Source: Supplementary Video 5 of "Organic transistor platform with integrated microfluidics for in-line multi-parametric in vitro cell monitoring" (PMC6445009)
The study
The authors combine a transparent conducting-polymer transistor (OECT) with a microfluidic channel to follow living kidney epithelial layers (MDCK II) both optically and electrically. The transistor channel can also be used as an electrode: a high-frequency voltage pulse electroporates and kills the cells lying on it, making a wound meant to match the channel in size and shape.

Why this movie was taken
It belongs to the wound-healing tests with a drug. The cells are MDCK II-pLifeAct, which carry RFP-labelled F-actin; the frame seen is greyscale transmitted light, so it does not show that label. The layer was electrically wounded and given a short (20 min) exposure to cytochalasin D, which inhibits actin polymerization; the title card gives 2 µg/ml. The large black blocks are the opaque gold source and drain contact lines. A clock in minutes is printed and ends at 600 min; the frame interval is not stated. Scale bar 50 µm. The file opens with a title card.

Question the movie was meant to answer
How do the cells around an electrical wound behave over time after cytochalasin D exposure, and does the wounded area change?

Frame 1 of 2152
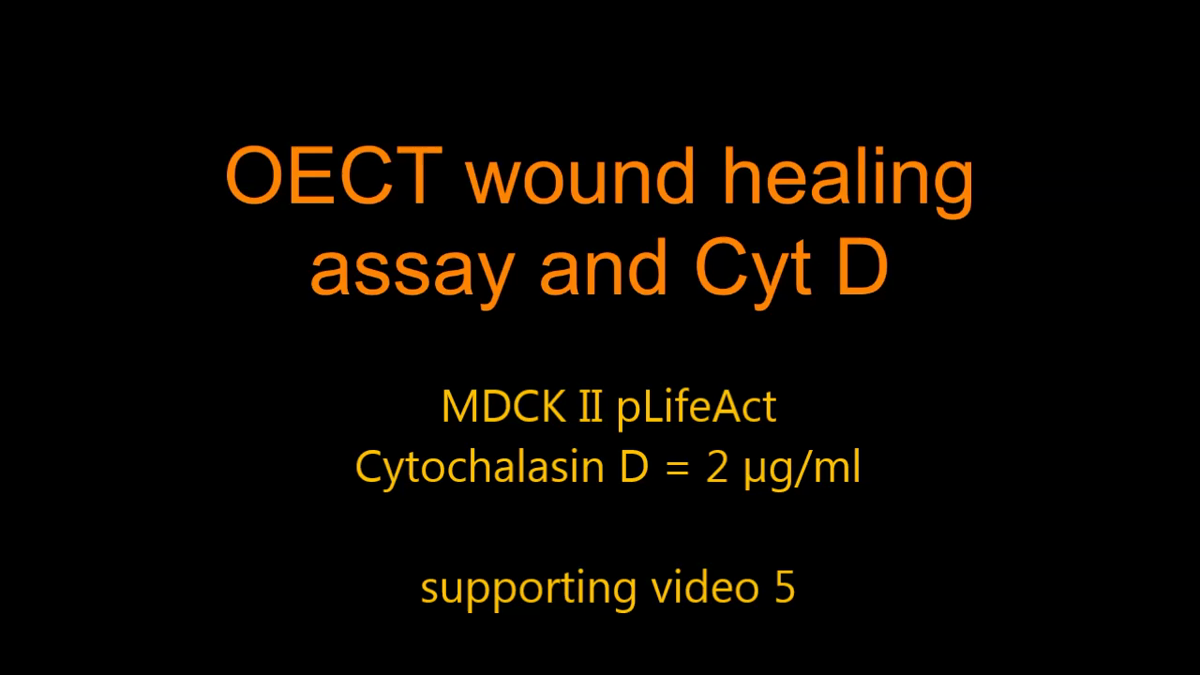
The system is a sheet of MDCK II cells, a canine kidney epithelial line whose cells seal to their neighbours through tight and adherens junctions, with actin and myosin anchored along those contacts. The sheet grows over a conducting-polymer transistor channel, and a voltage pulse through that channel permeabilises and kills the cells lying on it, leaving a gap bordered by living neighbours. In other MDCK wounds, border cells normally respond by extending actin-driven lamellipodia and crawling in, pulling the rows behind them through cadherin junctions, while actomyosin cables along the margin can help draw it closed.

Cytochalasin D caps the barbed ends of actin filaments, blocking the growth that pushes lamellipodia forward and disrupting the network that bears tension. The experiment therefore asks whether a wound can close after that machinery has been disturbed. Because exposure lasted only 20 minutes and the drug's effect is generally reversible on washout, closure might be delayed, recover later or fail; cells could also retract and widen the gap.

The layer's state cannot be judged yet: this frame is a title card naming the cells and the dose, 2 µg/ml, so the wound's starting size and the condition of its border must come from the first cell images.

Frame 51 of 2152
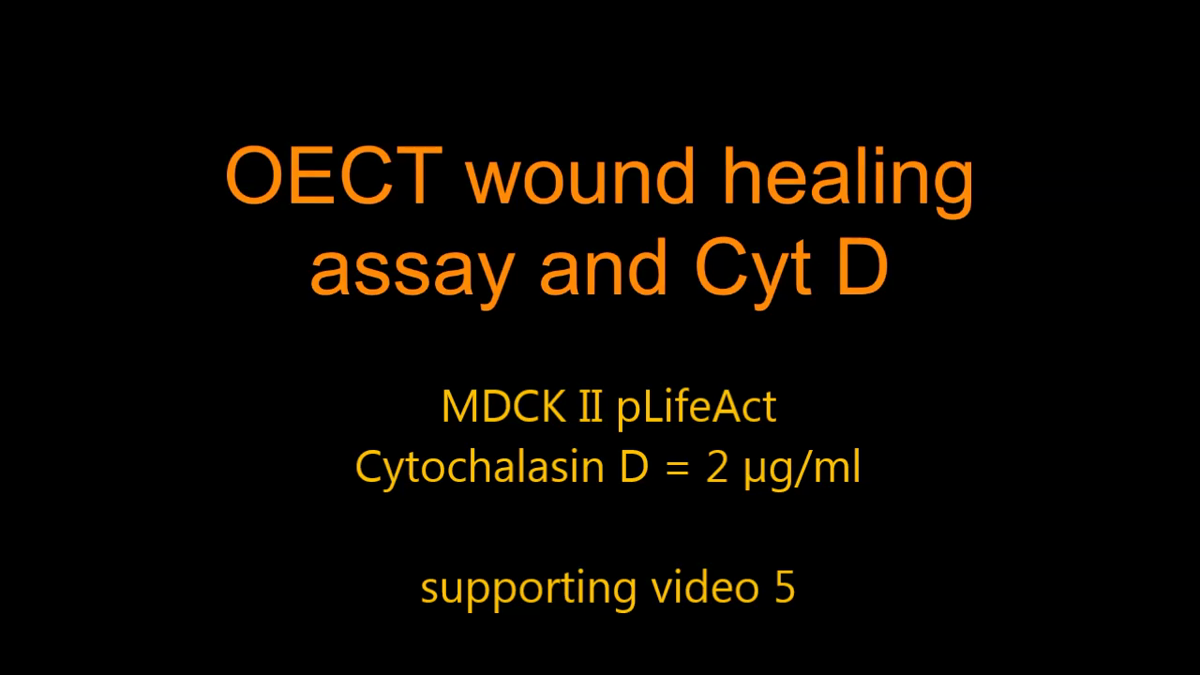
The MDCK II layer has not yet come into view: the title card is still showing, so this interval says nothing about how the cells at the wound border respond. No experimental time should be counted against these frames either, because the clock that runs to 600 min has not appeared, and a still card cannot be read as a wound that stays open or as cells that stay idle.

When the cells do appear, the first image will matter as the baseline. The useful things to establish are whether the killed cells still lie on the channel or have detached, and whether the living neighbours are flat and joined to one another or rounded and pulled apart, as epithelial cells often become when cytochalasin D disrupts their actin.

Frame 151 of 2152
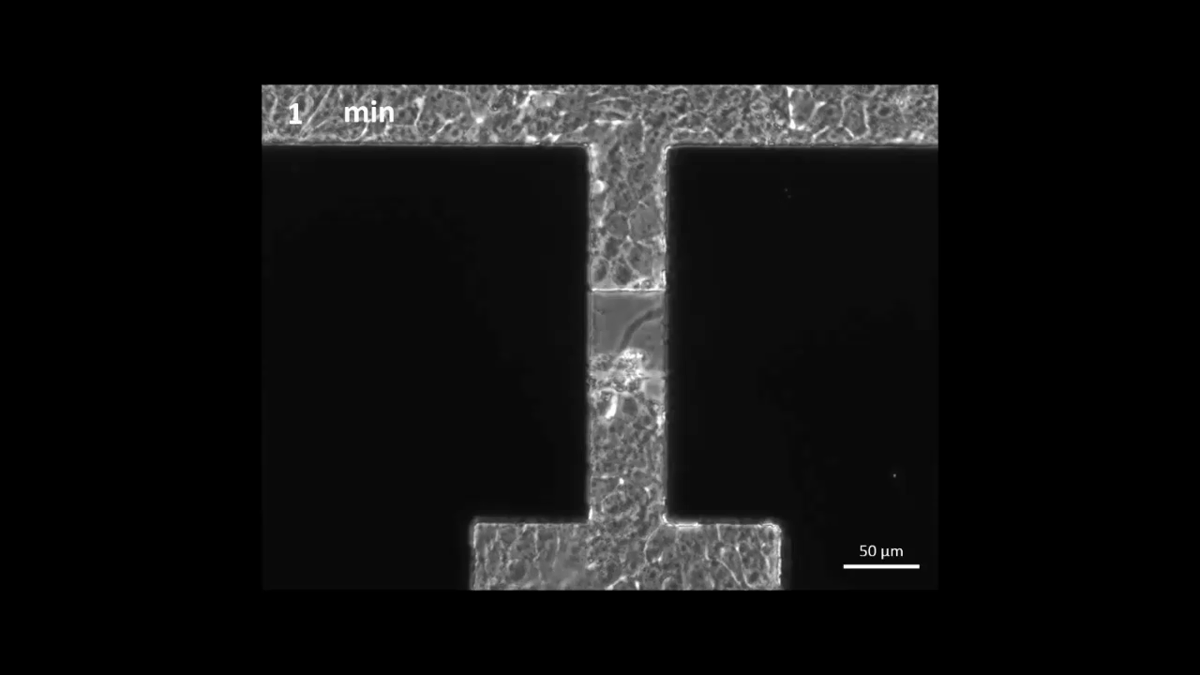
The MDCK II layer is now visible at 1 min, already wounded: cells have gone from most of the channel, a gap about 50 µm wide with roughly 40 µm of its length bare. One border is straight, following the channel edge, as expected if the pulse kills only cells on the polymer. At the opposite border, rough, refractile material, probably dead or dying cells that have not detached, covers part of the channel and spills about 12 µm past its edge. Beside it lies a smooth patch of similar length that looks empty, so damage or cell loss here probably reached beyond the polymer. Living neighbours would have to cross that ground, and the remains, before reaching the channel.

Farther back the sheet is continuous. Cells near the straight border keep polygonal outlines and shared contacts, except for a small granular body wedged between the edge and the gold. Actin could still be disturbed, since transmitted light does not report filaments. No lamellipodia are evident yet. The gold hides any cells flanking the channel, so only two of the wound's borders can be followed. The dark curved line in the gap is perhaps a crease in the polymer.

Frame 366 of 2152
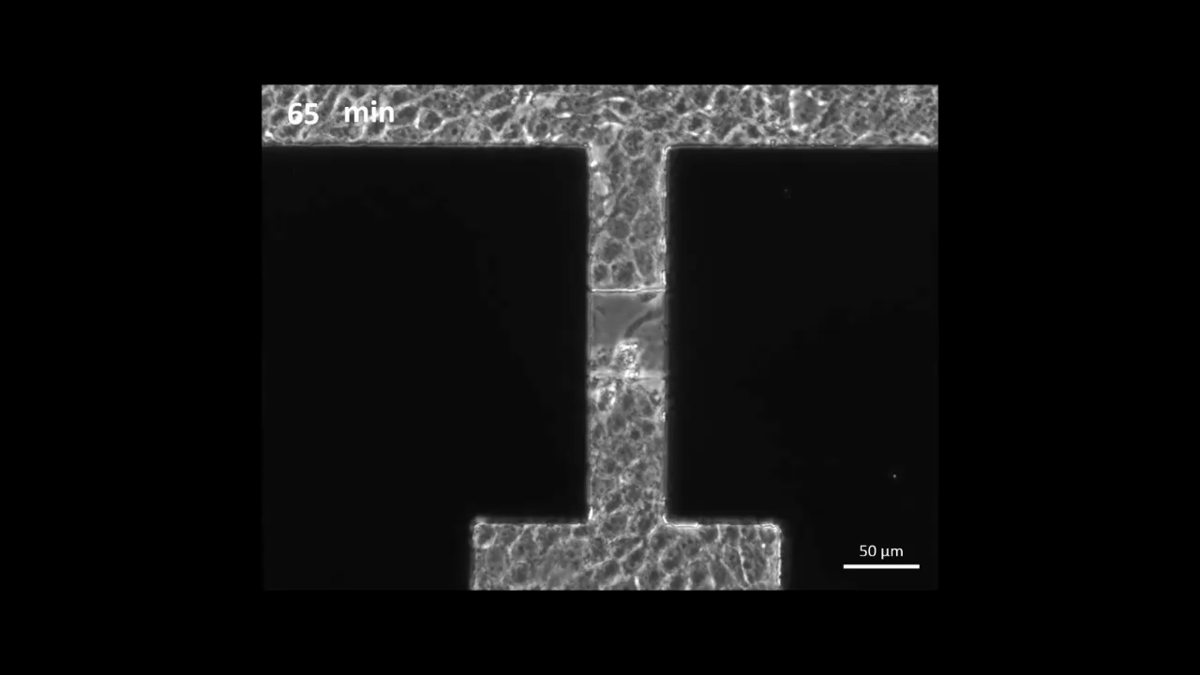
The border cells make a small, early start on closure, but by 65 min most of the channel is still bare. At the straight border, a small granular body beside the gold first bulges over the channel edge by about 11 to 19 min, withdraws by 29 min, then pushes out again to roughly 8 µm at about 50 to 55 min before flattening. Its to-and-fro movement suggests a weak protrusion by a border cell, though a loosely held damaged cell could look similar. Opposite, the front of the refractile remains advances about 5 µm, and neighbours behind it begin to fill the empty patch beyond the channel, so living cells are probably pushing or crawling there. The sheet has not retracted.

Between about 21 and 43 min, cells gained clearer, rounded-polygonal outlines throughout the sheet, including far from the wound. The fixed gold edges kept their sharpness, so focus drift is an unlikely cause; cells may be regaining cortical tension or changing height as cytochalasin washes out. An undrugged wound in the authors' companion movie also advances little in its first 30 min, so a slow start alone does not show a drug effect.

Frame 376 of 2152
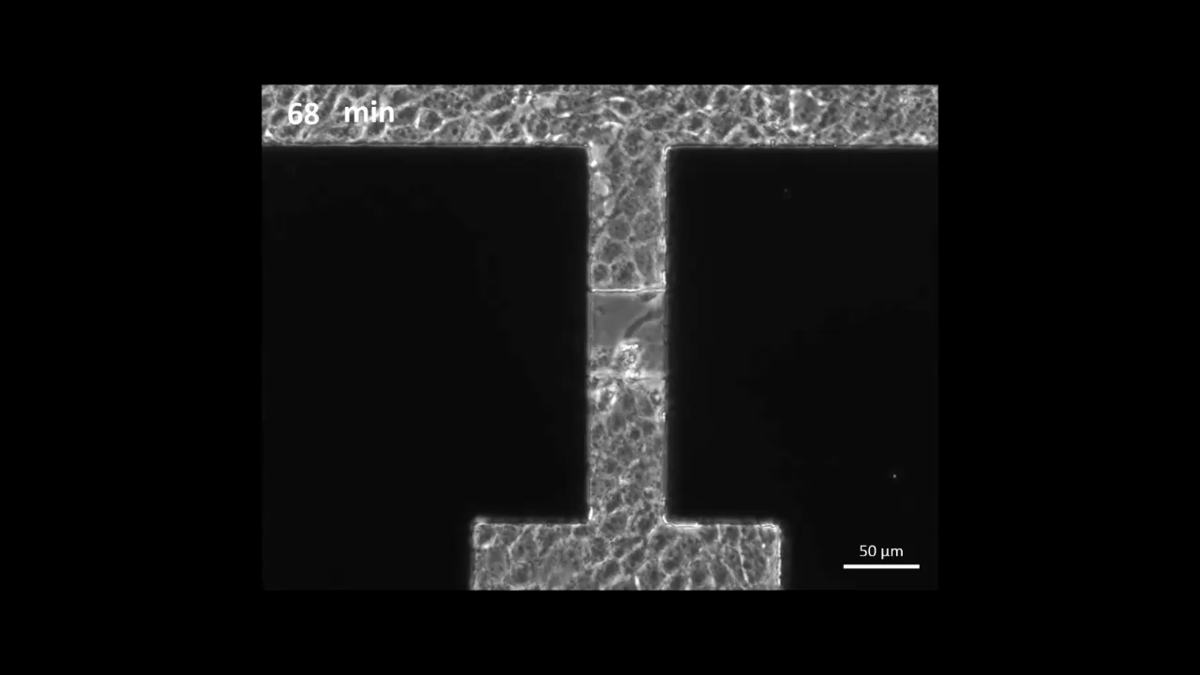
The wound borders hold their positions from 65 to 68 min: the small dark body at the straight border neither spreads nor withdraws, and the refractile remains opposite stay in place. The neighbouring cells keep the same outlines and contacts, so the sheet shows neither a new advance nor a retraction.

This pause says little about whether cytochalasin D is still limiting the cells. Undrugged MDCK borders in other studies typically advance at roughly 10 to 30 µm per hour, which would be only about 0.5 to 1.5 µm here, barely detectable. Fast ruffling or repeated extension and collapse of a large lamellipodium might have shown, and none is visible, though thin lamellipodia can escape transmitted light. The dark body extended and withdrew earlier, so its stillness over three minutes does not decide between a weak cell protrusion and a loosely held damaged cell.

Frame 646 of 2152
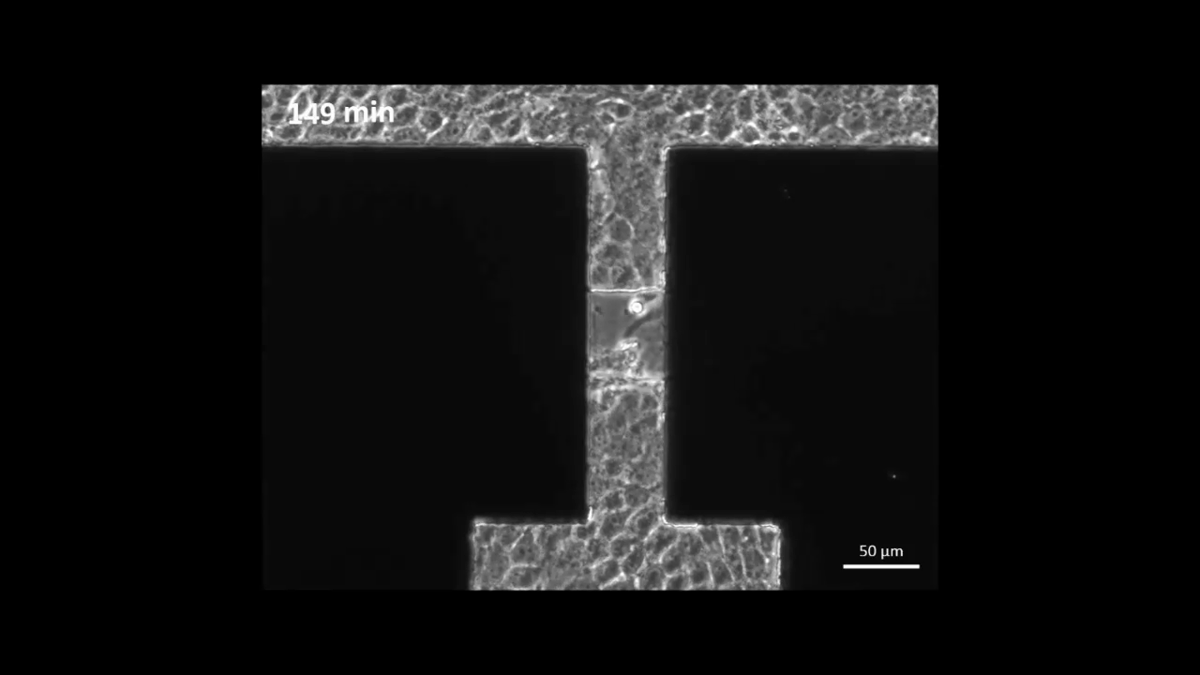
The wound is still open at 149 min, but the cells on its debris-covered side have moved. Between 68 and about 110 min, neighbours there finish filling the empty patch beyond the channel and form a smoother, bright margin about 5 µm short of the channel edge; since 1 min this margin has come forward roughly 9 µm. They can therefore crawl or spread, though slowly. The front of the remains on the polymer, which had gained about 6 µm by 75 min, then stops, so early cell movement probably pushed or carried it and has lost its effect.

At the straight border, cells behind the edge have crept only about 2 µm toward it since the start and do not cross. The dark body beyond it persists, with a faint web against the gold, but does not extend further. A refractile round body appears on the bare polymer abruptly at about 92 min and then stays put. It probably settled from the medium as a dead or loosened cell; a healthy attached cell would usually begin flattening within an hour, and this one does not.

Persisting actin impairment could explain why both borders stop at the channel. In the authors' undrugged companion wound, border cells have crossed most of a gap about twice as long by this time, over similarly rough remains, so the polymer edge and debris alone need not stop them.

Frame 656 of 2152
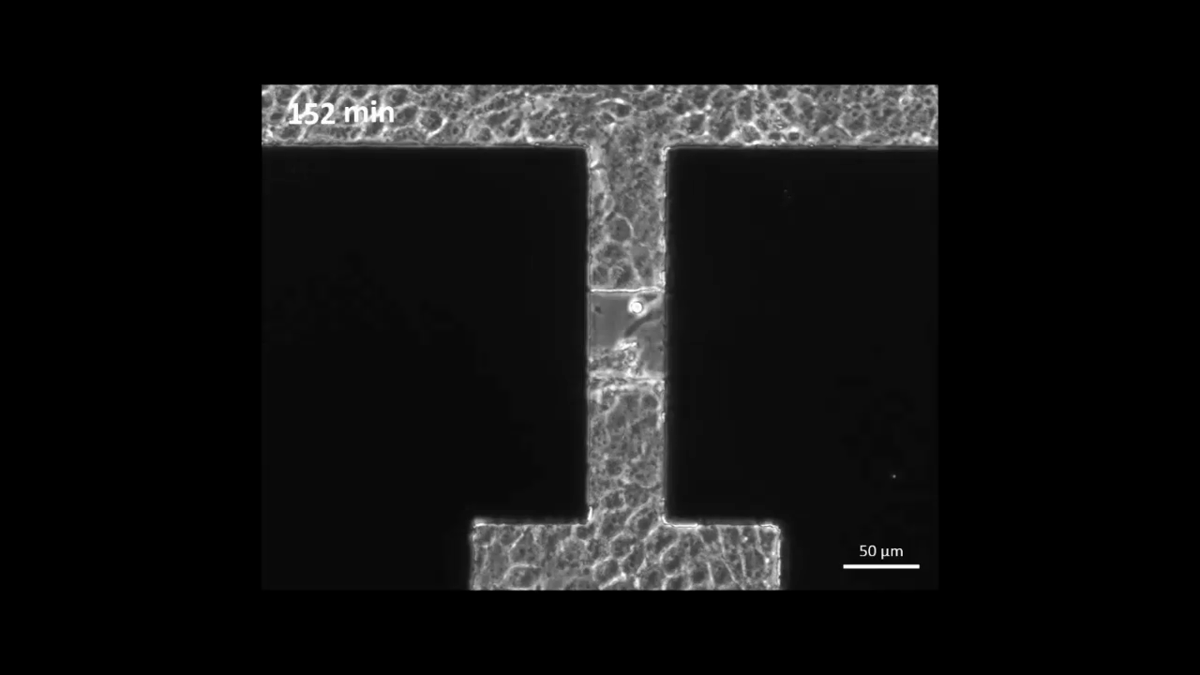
The wound does not visibly change between 149 and 152 min: neither border advances or retracts, and the rounded body and the remains stay where they were on the polymer. Neighbouring cells keep their contacts, so the layer is still holding together around the gap.

Three minutes is too short to detect slow crawling, so this adds almost nothing to the case for lasting cytochalasin D impairment. The rounded body neither blebs nor spreads visibly, which remains compatible with a dead or loosely attached cell.

Two bright boundaries lie at the debris-covered border and mean different things. The straight one is fixed and is the edge of the patterned channel. The curved one just behind it travelled forward over the first two hours, so it is probably the margin of living neighbours that has resealed there.

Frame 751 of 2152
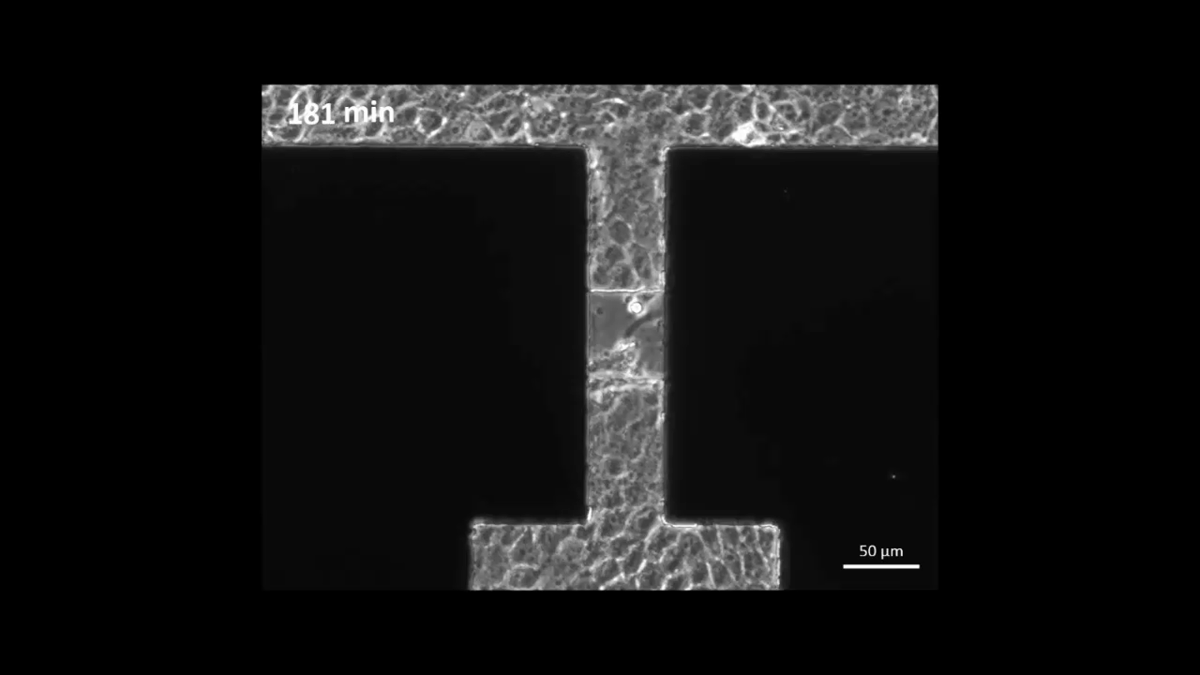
The wound stays stalled to 181 min, but the sheet around it is active, so the cells are not simply arrested. Behind the straight border, cells change shape and their contacts become more distinct, yet none visibly carries its edge across the polymer. Cortical remodelling is therefore continuing without productive migration. Lingering cytochalasin damage to protrusion could explain that mismatch, as could a pulsed surface or debris that gives poor footing; transmitted light cannot separate them.

Well away from the wound, in the intact sheet beside the gold, one site turns refractile from about 162 min and by 181 min is a compact, irregular bright body with neighbouring contacts converging on it. This is probably a dying cell being extruded, which in other epithelia depends on actomyosin contraction by its neighbours and keeps the barrier sealed. Mitotic rounding is less likely, since dividing cells usually become smooth spheres. No hole opens there. The rounded body on the polymer still has not spread, further supporting a non-viable cell.

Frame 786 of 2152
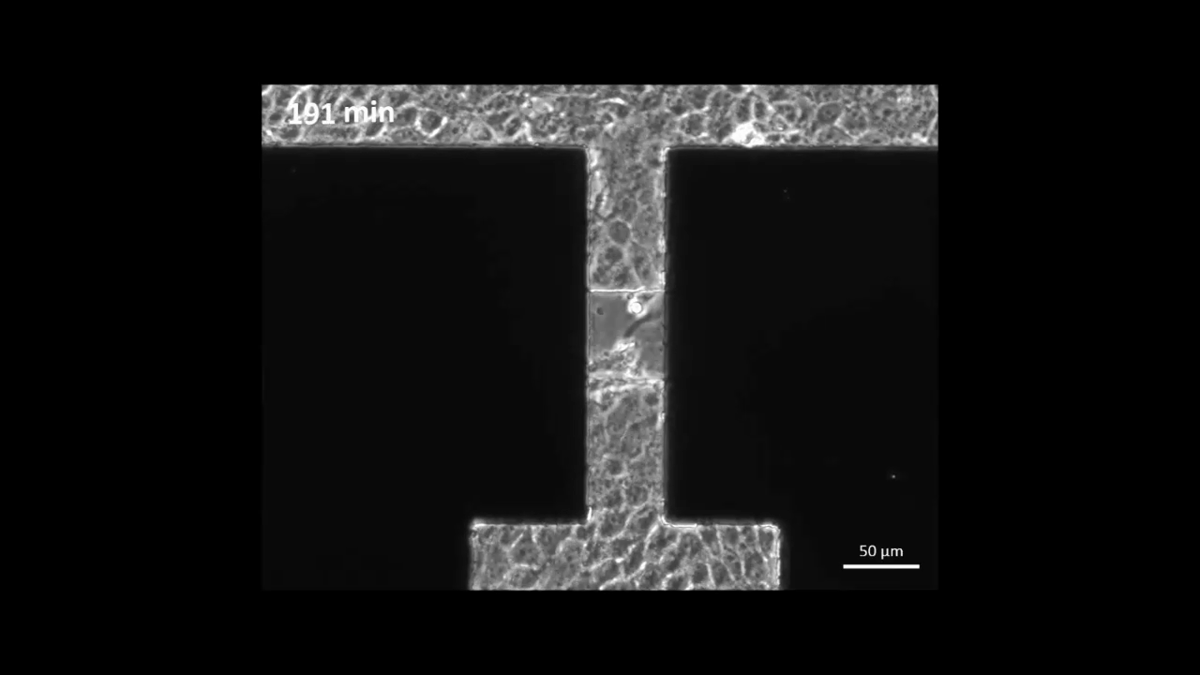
Cells behind both wound borders keep remodelling their shapes and contacts from 181 to 191 min, but the wound stays open. Near the straight border, cells have rounder, better-defined outlines without moving onto the polymer. Behind the debris-covered border, outlines in the formerly mottled sheet shift gradually and become easier to follow, with no matching advance of the edge. Cells there may be changing height or cortical tension, though a slight focus change could sharpen contacts too. At typical undrugged MDCK speeds, ten minutes would give only about 2 to 5 µm of advance, so the long stall remains more telling than this interval.

In the intact sheet, the bright body I read as a probable extruding cell persists, while the bright contacts beside it have dimmed. Its neighbours may be relaxing after drawing together beneath it, but this view cannot show whether they have sealed. No gap opens there, and the remains have not been carried away.

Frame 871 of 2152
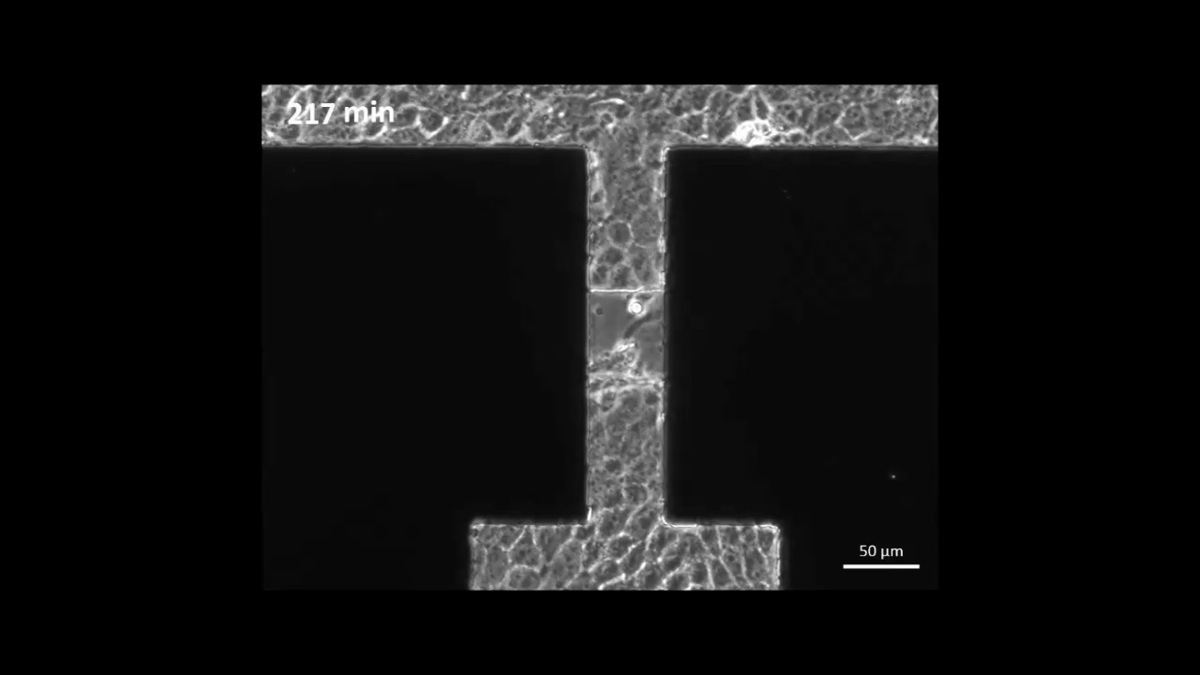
The wound stays stalled from 191 to 217 min. At typical undrugged MDCK speeds, 26 minutes should give roughly 4 to 13 µm of advance, so this interval is long enough for the absence of movement to count. Cells at the straight border instead remodel in place: their outlines become rounder and more closely packed, yet no cell edge crosses onto the polymer. Their contacts and cortex are therefore still adjusting, while protrusion, traction or footing on the channel remains inadequate. Behind the debris-covered border, cell outlines shift and some blur again, so the clearer contacts I noted there were not a steady recovery.

In the intact sheet, the probable extruding cell broadens into a larger, irregular bright mass by 217 min, perhaps as it fragments or a second cell joins it. Bright contacts again converge on it, so their earlier dimming was temporary and does not support my suggestion that its neighbours had finished contracting. No hole is visible around it.

